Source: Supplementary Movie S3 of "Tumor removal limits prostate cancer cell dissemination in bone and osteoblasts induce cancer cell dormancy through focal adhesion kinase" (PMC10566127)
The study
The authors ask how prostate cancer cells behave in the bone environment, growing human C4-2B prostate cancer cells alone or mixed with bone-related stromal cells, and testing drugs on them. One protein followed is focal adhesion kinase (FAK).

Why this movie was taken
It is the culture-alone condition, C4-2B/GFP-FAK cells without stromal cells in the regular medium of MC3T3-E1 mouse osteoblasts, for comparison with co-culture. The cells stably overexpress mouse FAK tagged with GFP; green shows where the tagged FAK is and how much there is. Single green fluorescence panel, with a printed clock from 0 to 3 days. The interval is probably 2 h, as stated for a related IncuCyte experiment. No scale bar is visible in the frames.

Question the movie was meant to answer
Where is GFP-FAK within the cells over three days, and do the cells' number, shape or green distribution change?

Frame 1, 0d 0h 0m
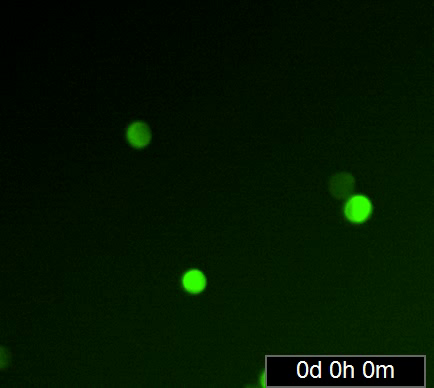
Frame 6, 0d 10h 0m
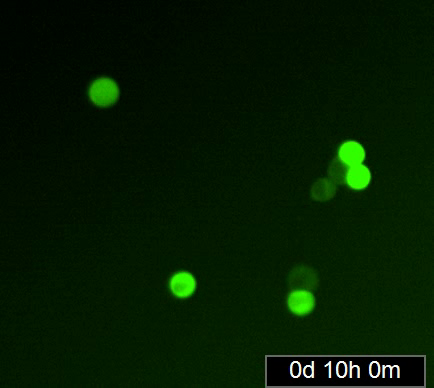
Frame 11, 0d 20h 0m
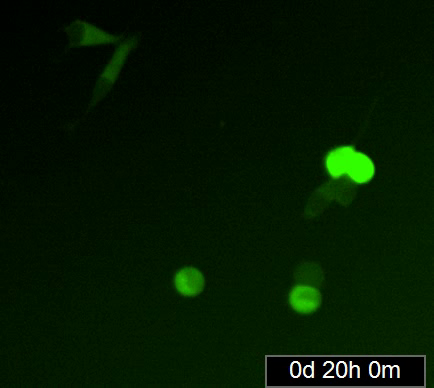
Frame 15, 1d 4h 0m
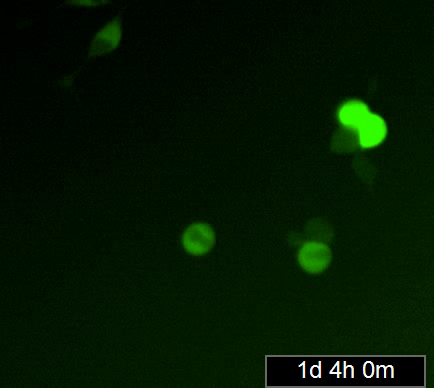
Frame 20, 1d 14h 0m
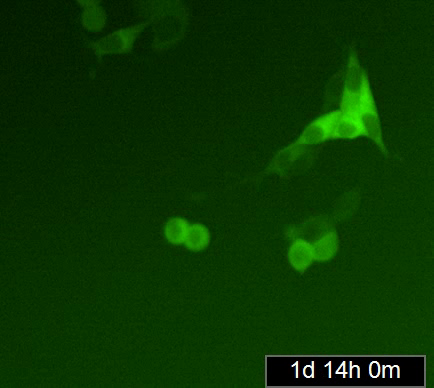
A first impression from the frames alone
No bright founder spreads before its first probable division in this field. Frames: the upper left founder stays round until it becomes two cells at 0d 12h, and its daughters spread by 14-16 h. The bright founder of the right-hand pair is round until it divides at 0d 8-10h. Its daughters become at most briefly oval or angular until their own division, and stable spreading appears in the granddaughters at 1d 8h. The lower left and lower right bright founders stay round and nearly in place for about 30 h, and only their daughters spread. Inference: passage through mitosis may be needed, though not sufficient, for stable spreading, for example by resetting cortical tension, renewing surface integrins or laying down matrix. These cells hold position and enlarge while round, so they appear tethered and cycling without ordinary spreading. The alternative is a slow, time-dependent recovery that by chance takes longer than one cycle. Only four bright founders are visible.

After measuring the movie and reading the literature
Round cancer cells divide before flattening, not always
In this field all four trackable bright prostate cancer cells stayed round until their first division, but in the companion culture-alone movie one of three flattened about 16 hours before dividing, so division is not a general requirement for flattening.

When prostate cancer cells are put into a fresh dish, must they divide before they can flatten? The first reader saw that no bright founder here spread before dividing, and suggested that mitosis may be needed.

The tests that would settle this, cell-cycle arrest, a nuclear marker and both media side by side, cannot be run on these files. What can be done is to check the order in each cell and look for exceptions.

The observation holds in 4 of 4 bright founders and one dim one. The upper left founder keeps an aspect ratio of 1.02-1.10 to 10 h, becomes two bodies at 12 h and has a spread daughter at 14 h. The lower left founder is a disc for 30 h, is two bodies at 32 h, and its daughters stay round until about 50 h. The lower right bright founder is a disc for 30 h, is two bodies at 32 h and spreads at 38-42 h. The right-hand bright founder is two bodies at 10 h, with stable spreading near 32 h; its dim partner divides by 8 h, then spreads.

The general requirement fails in the closest comparison. S5 is also culture alone, in OP-9 medium. One of its three founders is round at 0-2 h, extends at 4 h and is bipolar at 10-14 h (aspect ratio 2.35-2.68). It rounds at 20 h and is two spread daughters at 22 h, so it spread about 16 h before it divided. A bright S6 founder also protrudes before dividing, with less certain identity. Across S3-S6, 9 of 11 readable founders divided while round and 2 did not. The pattern is common, not obligatory.

Within S3 the link is loose. Lags run from about 2 to 24 h, and shuffling preserves the order in 50% of permutations (17% on the strictest count).

The simplest account is that spreading recovers slowly and unevenly while the cycle runs on. That cause is inferred. It fits the weak attachment of the parent line LNCaP and division without spreading in other cycling cells. Against it, LNCaP attached by 24 h in that study, and two founders here waited 30 h. Serum also probably differs, 20% for OP-9 and 10% for MC3T3-E1 cells, so a requirement confined to poorer medium is not excluded.

Figures 2 and 6, the text passages and the movie legends do not mention the order, and searches found no report of it. Nearest is PMC3535415; what remains new is a descriptive case in one cell line. This is a correct observation with an ordinary likely explanation, so it scores low.

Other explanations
1. Passage through mitosis is required for spreading in general, about 3%. For: 9 of 11 founders in that order. Against: clear S5 counter-example, probable S6 counter-example.

2. Mitosis helps or is needed only in some conditions (10% serum, poor coating), about 15%. For: S3 5 of 5; S4 1 of 1; an S3 upper left daughter is spread 2 h after the first two-body frame. Against: S3 lags of 2-24 h, permutation 0.5, few cells; daughters of two founders stay round about 18-24 h after dividing.

3. Spreading follows time since plating, matrix deposition or neighbours, about 5% as a separate cause; it overlaps with the best explanation. For: spread cells accumulate over 12-54 h. Against: spreading is not synchronous even within one field.

4. Founders were already in mitosis or late cycle at time 0, about 4%. For: two divide by 10-12 h. Against: two stay round 30 h, much longer than mitosis, while projected area grows about 1.6-1.9 fold.

5. GFP-FAK dose or light damage delays spreading, about 3%. For: the dim right-hand S3 partner spread before its bright neighbour. Against: the saturated S6 founder protruded at 4 h. Not tested with untagged cells.

6. Imaging artefact, below 1% for the unsaturated founders: extensions resolve in neighbouring cells.

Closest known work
Nearest: PMC3535415 (opened). Cycling N2A, CHO and GEbeta1 cells progress through the cycle without spreading or focal adhesions if MAPK is active. Same: cycling uncoupled from spreading. Different: mitotic shake-off and actin drugs. Left as new: only the descriptive case, freshly plated untreated C4-2B/GFP-FAK cells dividing while still round.

PMC4223027 (opened): LNCaP, parent of C4-2B, attaches weakly; coating changes the share of round cells. Different: attached by 24 h; no per-cell order of division and spreading in the passages read.

PMC6122981 (opened): adhesion area rises from G1 to S and falls in G2 through CDK1. Different: already adherent HeLa and U2OS.

PMC10104879 (opened): mitotic cells bind matrix but cannot spread. Explains roundness in mitosis, not 30 h of it.

PMC4110749 (opened): time to first division after plating in human embryonic stem cells. Scores survival and division, not spreading.

PMC6901558 (not opened, abstract only): live imaging of quiescence in C4-2B4.

No title or opening in checks reported spreading only after a first division.

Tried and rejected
- S1 and S2 as tests: cells already spread at time 0.
- Brightness as predictor of late spreading: a dim S3 partner was early, but the brightest S6 founder was also early.
- Lower right trace in a check jumped to another cell; redone in a check.
- The S5 trace in a check merges with a neighbour from 16 h, so its numbers are used only to 14 h; 16-22 h is read by eye.
- The S6 trace takes the largest bright object across stage shifts, and two bright cells are in frame 1; secondary support only.
- One S5 founder is cut by the image edge and one by the edge and clock box, so roundness is judged on the visible part.
- A dim S4 cell looked slightly oval at 10 h with no division seen; too faint to count either way.
- Area as growth is approximate: blur and brightness affect it.

